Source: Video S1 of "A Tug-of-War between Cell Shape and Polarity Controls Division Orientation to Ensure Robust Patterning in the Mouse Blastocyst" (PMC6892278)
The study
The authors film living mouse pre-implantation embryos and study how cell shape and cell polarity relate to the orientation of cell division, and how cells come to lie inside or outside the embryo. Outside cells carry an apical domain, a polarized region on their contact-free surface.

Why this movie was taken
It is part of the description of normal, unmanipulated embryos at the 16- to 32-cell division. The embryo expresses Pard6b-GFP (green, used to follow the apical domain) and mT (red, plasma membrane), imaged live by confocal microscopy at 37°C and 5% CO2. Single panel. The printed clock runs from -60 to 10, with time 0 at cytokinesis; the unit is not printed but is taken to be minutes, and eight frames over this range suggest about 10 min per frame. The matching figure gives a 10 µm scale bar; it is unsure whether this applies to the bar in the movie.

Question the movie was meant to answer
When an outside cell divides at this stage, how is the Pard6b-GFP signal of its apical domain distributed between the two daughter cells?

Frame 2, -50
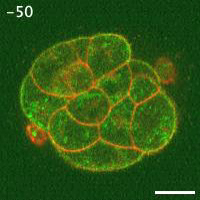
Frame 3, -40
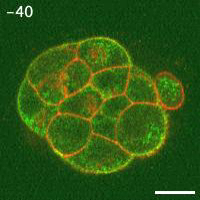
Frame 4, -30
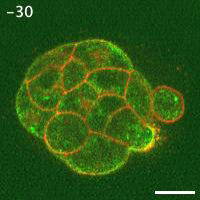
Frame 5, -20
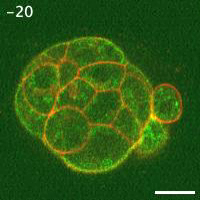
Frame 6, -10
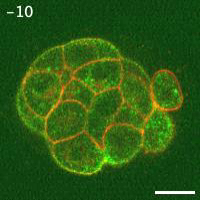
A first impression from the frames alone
An outside cell gathers its apical domain into a compact Pard6b-rich cap with rough membrane outside it. Seen: the cell is round at -40; at -30 its exposed span is much shorter, it tapers to an outward bulge, Pard6b and mT are both strong there, and rough mT-rich material lies just outside; at -20 it is no longer one profile. Known: constriction crowds membrane, and polar cortex can bleb in anaphase. Inference: this could be apical constriction before internalisation, anaphase with an outward-pointing spindle, or a furrow grazed by the section. The third option would unite it with the later furrow accumulation in the lowest cell. The distinction matters because the same Pard6b gathering would mean exit from the surface in one case and sharing of the domain in another.

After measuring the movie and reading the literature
Embryo cell's polarity cap bunches up, probably dividing
In one normal mouse embryo, one outside cell's polarity-protein coat became a short, bright, ruffled cap within ten minutes, probably because that cell was dividing at an angle, but a single optical section without a DNA marker cannot prove it.

The decisive tests, a z-stack and a chromatin marker, are absent, so the cause is untested. What follows concerns one cell.

The mouse morula at this stage is wrapped by polarised outside cells. This movie shows the lowest one sharing its Pard6b surface between two daughters. The observation concerns its right-hand neighbour, which the paper does not discuss.

The observation holds. From -40 to -30 this cell's exposed edge shortens by 40%, Pard6b per unit length rises 53% and membrane label 27%, while the lowest cell hardly changes. The Pard6b summed along the edge falls only 4-11%, as if gathered, although two dimensions cannot show conservation. Part of the rise is plain membrane crowding: relative to membrane, Pard6b gains 19%, against 7% in the lowest cell. Membrane-rich spots lie just outside. At -20 a wedge and an outer bulge occupy the place.

Division is the best guess. The cell rounds, then two profiles follow within twenty minutes. Cap and seam carry equal Pard6b, and the seam then halves (labels corrected), much as the lowest cell's furrow brightens and fades. Ezrin collects along a fresh division line in another movie, and the Methods state this for Ezrin. I put any division at about 70%, an oblique or radial one at about 45%. Slow constriction fits less well: the change is abrupt and follows rounding, whereas published constriction is gradual.

Several measurements go against the stronger story of a cap handed to an outer daughter. The bulge's outer rim is no brighter than the cell was before. The wedge's interior has as much Pard6b as the lowest cell's, so it is not shown to be deprived. The seam lies mainly against a neighbour. Wedge and bulge together have 61% of the mother's section area, against 137% for the lowest cell's daughters, and the embryo rolls. Much of the cell is out of view.

Nor does it repeat. The lowest cell, the other division followed here, did not shorten its edge beforehand: one of two cells. An isolated cell's cap widened and dimmed, and the Ezrin movie shows no such cap: none of two movies able to show it.

The paper plots nine cells with ratios above one half and calls symmetric division predominant, not exclusive. Earlier tracking found some asymmetric divisions at this stage. A radial division here would be an ordinary minority event. What is left as new is a transient Pard6b-rich cap in one unmarked cell.

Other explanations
1. X divides across the plane and the section grazes its furrow; O and T are sisters or one sister plus a neighbour, and Pard6b may be shared equally: about 25%. For: 36% area loss, blurred O rim, material beyond the cap, symmetric divisions being the majority. Against: O and T differ in green at equal red (76 v 39), though tangential apical cortex in O could cause that.
2. Apical constriction before internalisation, O an unrelated cell rolling into view: about 15%. For: T is wedge-shaped, loses the surface and shrinks in section; known route, described as gradual. Against: 40% in one 10-min step just after rounding; mT-rich material outside; no earlier exterior profile at O's site.
3. Roll or tangential section of unchanged apical cortex: about 10%. For: the plane does change, the in-plane Pard6b sum is nearly constant and mT rises with it. Against: the cap stays a ridge (half-maximum width red 5 to 5, green 5.5 to 6.5 px) and is not a filled patch.
4. Dying or extruding cell: about 5%; O stays intact for 30 min.
With the best explanation (45%) these sum to 100%.

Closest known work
Nearest opened: PMC6892278 itself: same embryo and reporter, symmetric sharing, furrow accumulation stated for Ezrin. Left as new: only this one unmarked cell's transient cap and seam.
PMC4034423 Watanabe 2014 (opened, passages): 16-32 divisions biased to symmetric; reasonably asymmetric ones exist and their inside daughters can become TE; inward movement. Same kind of event; no polarity reporter followed through mitosis in the passages read.
PMC5300053 Korotkevich 2017 (opened, passages): 8-16 divisions mostly pass the apical domain to one daughter. Earlier stage, Ezrin.
PMC10226985 (opened, passages): internalisation by gradual apical constriction; no Pard6b cap.
PMC11520972, PMC5376319: search results only, not opened. Samarage 2015, Anani 2014, Maitre 2016, Pomp 2022: seen only as citations.

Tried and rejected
Brightening, bleaching or splice: rejected (D nearly flat over the same step). A check had swapped channel labels; a first reading that mT rose more than Pard6b is withdrawn. The claim that O inherits the bright cap and T lacks Pard6b is withdrawn: O's rim is not brighter than X was, and T's cytoplasm matches D's. Small-box G/R depends on pixel choice and is not used to rank. Drift correction cannot recover the lost plane. The mmc6 box is partly saturated, used qualitatively. Watershed of O in frames 7-8 is ragged. One keyword search returned nothing and was repeated.

